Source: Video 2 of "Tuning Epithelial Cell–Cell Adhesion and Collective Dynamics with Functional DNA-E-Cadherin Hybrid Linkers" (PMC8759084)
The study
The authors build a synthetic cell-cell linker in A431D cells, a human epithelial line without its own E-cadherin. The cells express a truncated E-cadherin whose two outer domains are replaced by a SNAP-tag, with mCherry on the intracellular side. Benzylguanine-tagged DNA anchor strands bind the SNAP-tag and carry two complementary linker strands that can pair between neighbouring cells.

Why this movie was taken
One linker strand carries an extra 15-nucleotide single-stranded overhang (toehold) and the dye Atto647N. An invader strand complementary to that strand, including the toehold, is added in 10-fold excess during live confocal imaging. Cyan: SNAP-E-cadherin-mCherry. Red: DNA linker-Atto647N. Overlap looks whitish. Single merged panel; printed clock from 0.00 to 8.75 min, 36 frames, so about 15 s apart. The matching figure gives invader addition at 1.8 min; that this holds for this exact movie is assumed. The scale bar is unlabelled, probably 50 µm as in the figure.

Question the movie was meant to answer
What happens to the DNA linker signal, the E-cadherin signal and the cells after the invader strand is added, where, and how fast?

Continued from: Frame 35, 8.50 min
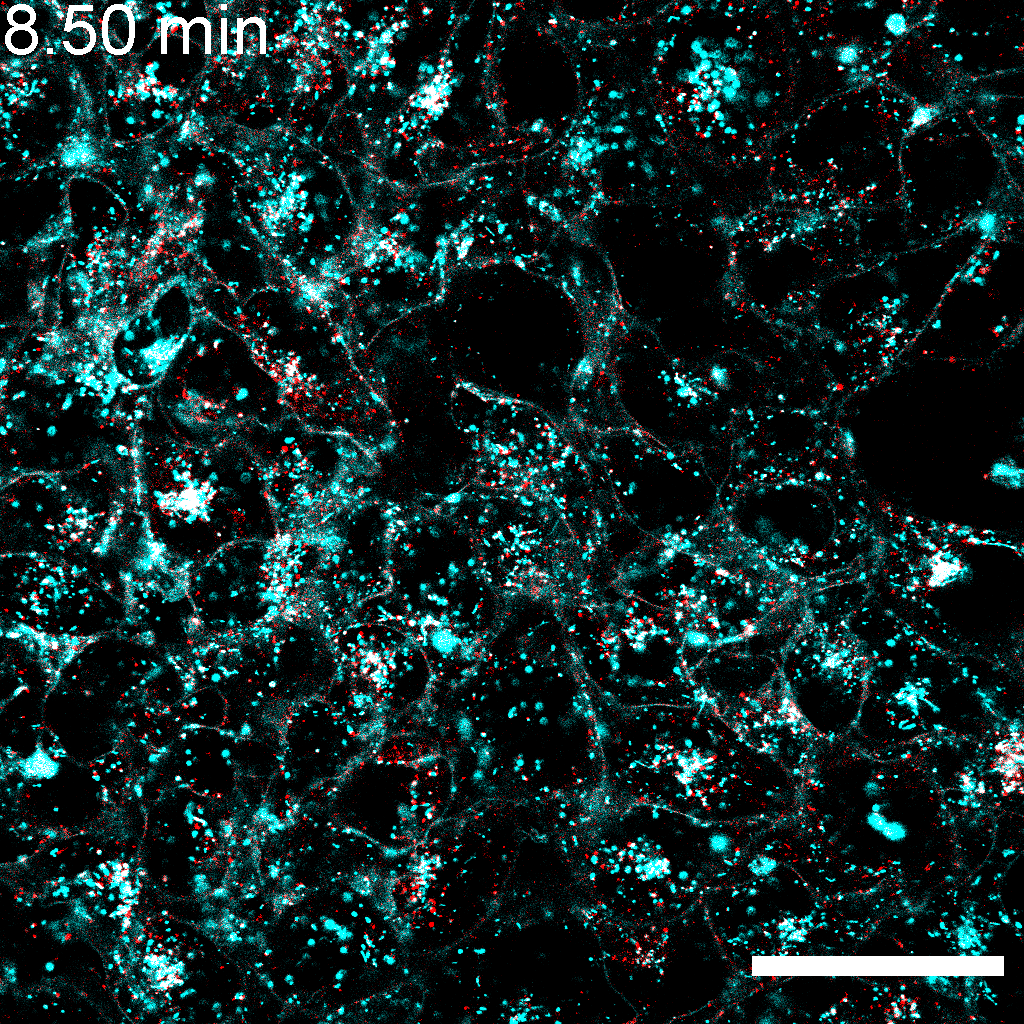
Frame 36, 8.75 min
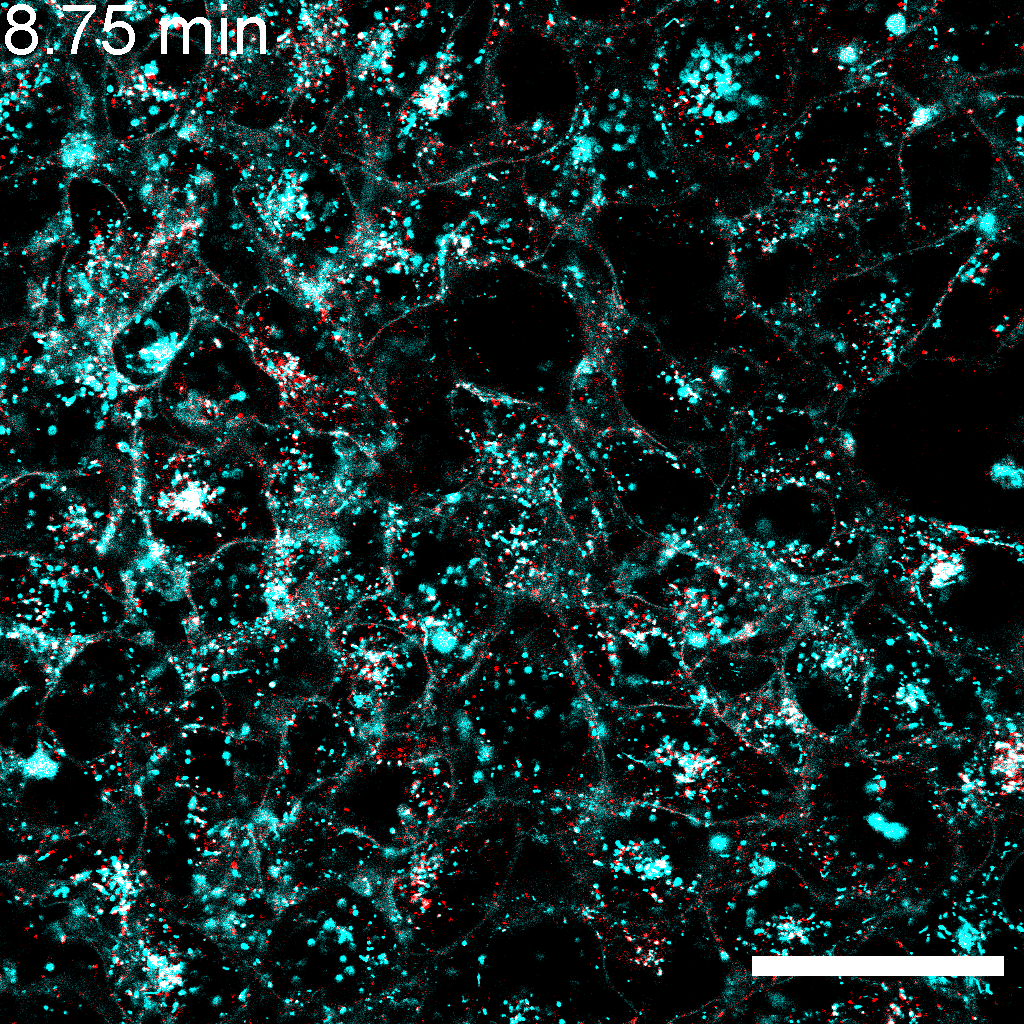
The cells end the movie in the same unlinked state, about 7 min after the assumed invader addition. Over this last scan Atto647N does not return to the borders and mCherry still outlines them. Some contacts look crisper and others fainter, as expected between two scans from small membrane movements or focus drift. The vesicles keep rearranging within 15 s, while the bright double-labelled cluster beside a nucleus stays in place and keeps its DNA, so the internalised linker remains out of the invader's reach.

The invader thus strips most of the DNA from the surface while leaving much of the receptor on the cell borders. Receptor-bearing puncta and haze inside the cells are now much more abundant than at the start, but they built up gradually from before the assumed addition, so unlinking is not shown to cause them. Neighbours still do not retract and the large gap keeps its outline, so the movie shows molecular unlinking, but not whether adhesion strength fell. Testing that would need applied force or longer observation.

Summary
A431D cells carry a receptor whose adhesive part is DNA: SNAP-tag outside, a cadherin remnant with mCherry inside. From 0.00 to 1.75 min, Atto647N-labelled linker lies with the receptor on cell borders, and a separate pool sits in internal vesicles. By 2.00 min, just after the assumed invader addition, border linker falls by roughly half or more across the field. It thins slowly until about 3.5 to 4.75 min, then stays low to 8.75 min. The likely mechanism is toehold binding and branch migration, which frees the labelled strand from its surface attachment. The receptor remains on many borders, and clusters carrying both labels keep their dye, probably because membrane shields them from invader.

A second, slower change runs through the whole movie. mCherry puncta and haze inside the cells increase by about 70% at a nearly constant rate that starts before the assumed addition, so borders stand out less by the end. A gradual shift of the optical section is the simplest explanation; receptor redistribution could contribute. Neighbours show no coordinated retraction.

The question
The invader most likely removes most linker from cell borders across the whole field, mainly between 1.75 and 2.25 min, with a tail to about 3.5 to 4.75 min; compare 0.00 with 2.25 and 4.75. Internal linker persists. E-cadherin stays on many borders through 8.75 min, so receptor loss cannot explain the sudden drop, although its borders become less distinct. The layer does not visibly come apart, and the large gap does not widen. The movie answers clearly for the linker, and partly for the receptor and cells: it has no focus control, no scrambled-strand control, and no applied force to test adhesion.

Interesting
First, some internal compartments keep both labels throughout, including the bright cluster beside a nucleus. Linker is probably internalised before invader arrives and recycles slowly. I am confident that it persists, less so about which compartment it occupies. Lysosomal and recycling-endosome markers, plus permeabilisation before invader addition, would test this.

Second, mCherry puncta and haze rise at about the same rate before and after linker loss, and round vesicles appear over formerly dark regions. That timing argues against unlinking as the trigger and favours a drifting optical section, though a later receptor contribution cannot be excluded. Confidence in the trend is high, in a biological cause low. Z-stacks with a membrane marker, scrambled invader and blocked endocytosis would separate these.

Third, one elongated cell holds Atto647N-rich puncta with little mCherry, already present at 0.00 min and still there at 8.75. Because they precede the drop, they need not be released duplex taken up again; DNA may have separated from the receptor's tail during degradation, or the receptor may be too dim to see. Confidence is moderate that the puncta are real, low on cause. A differently labelled invader and lysosomal inhibitors would help.

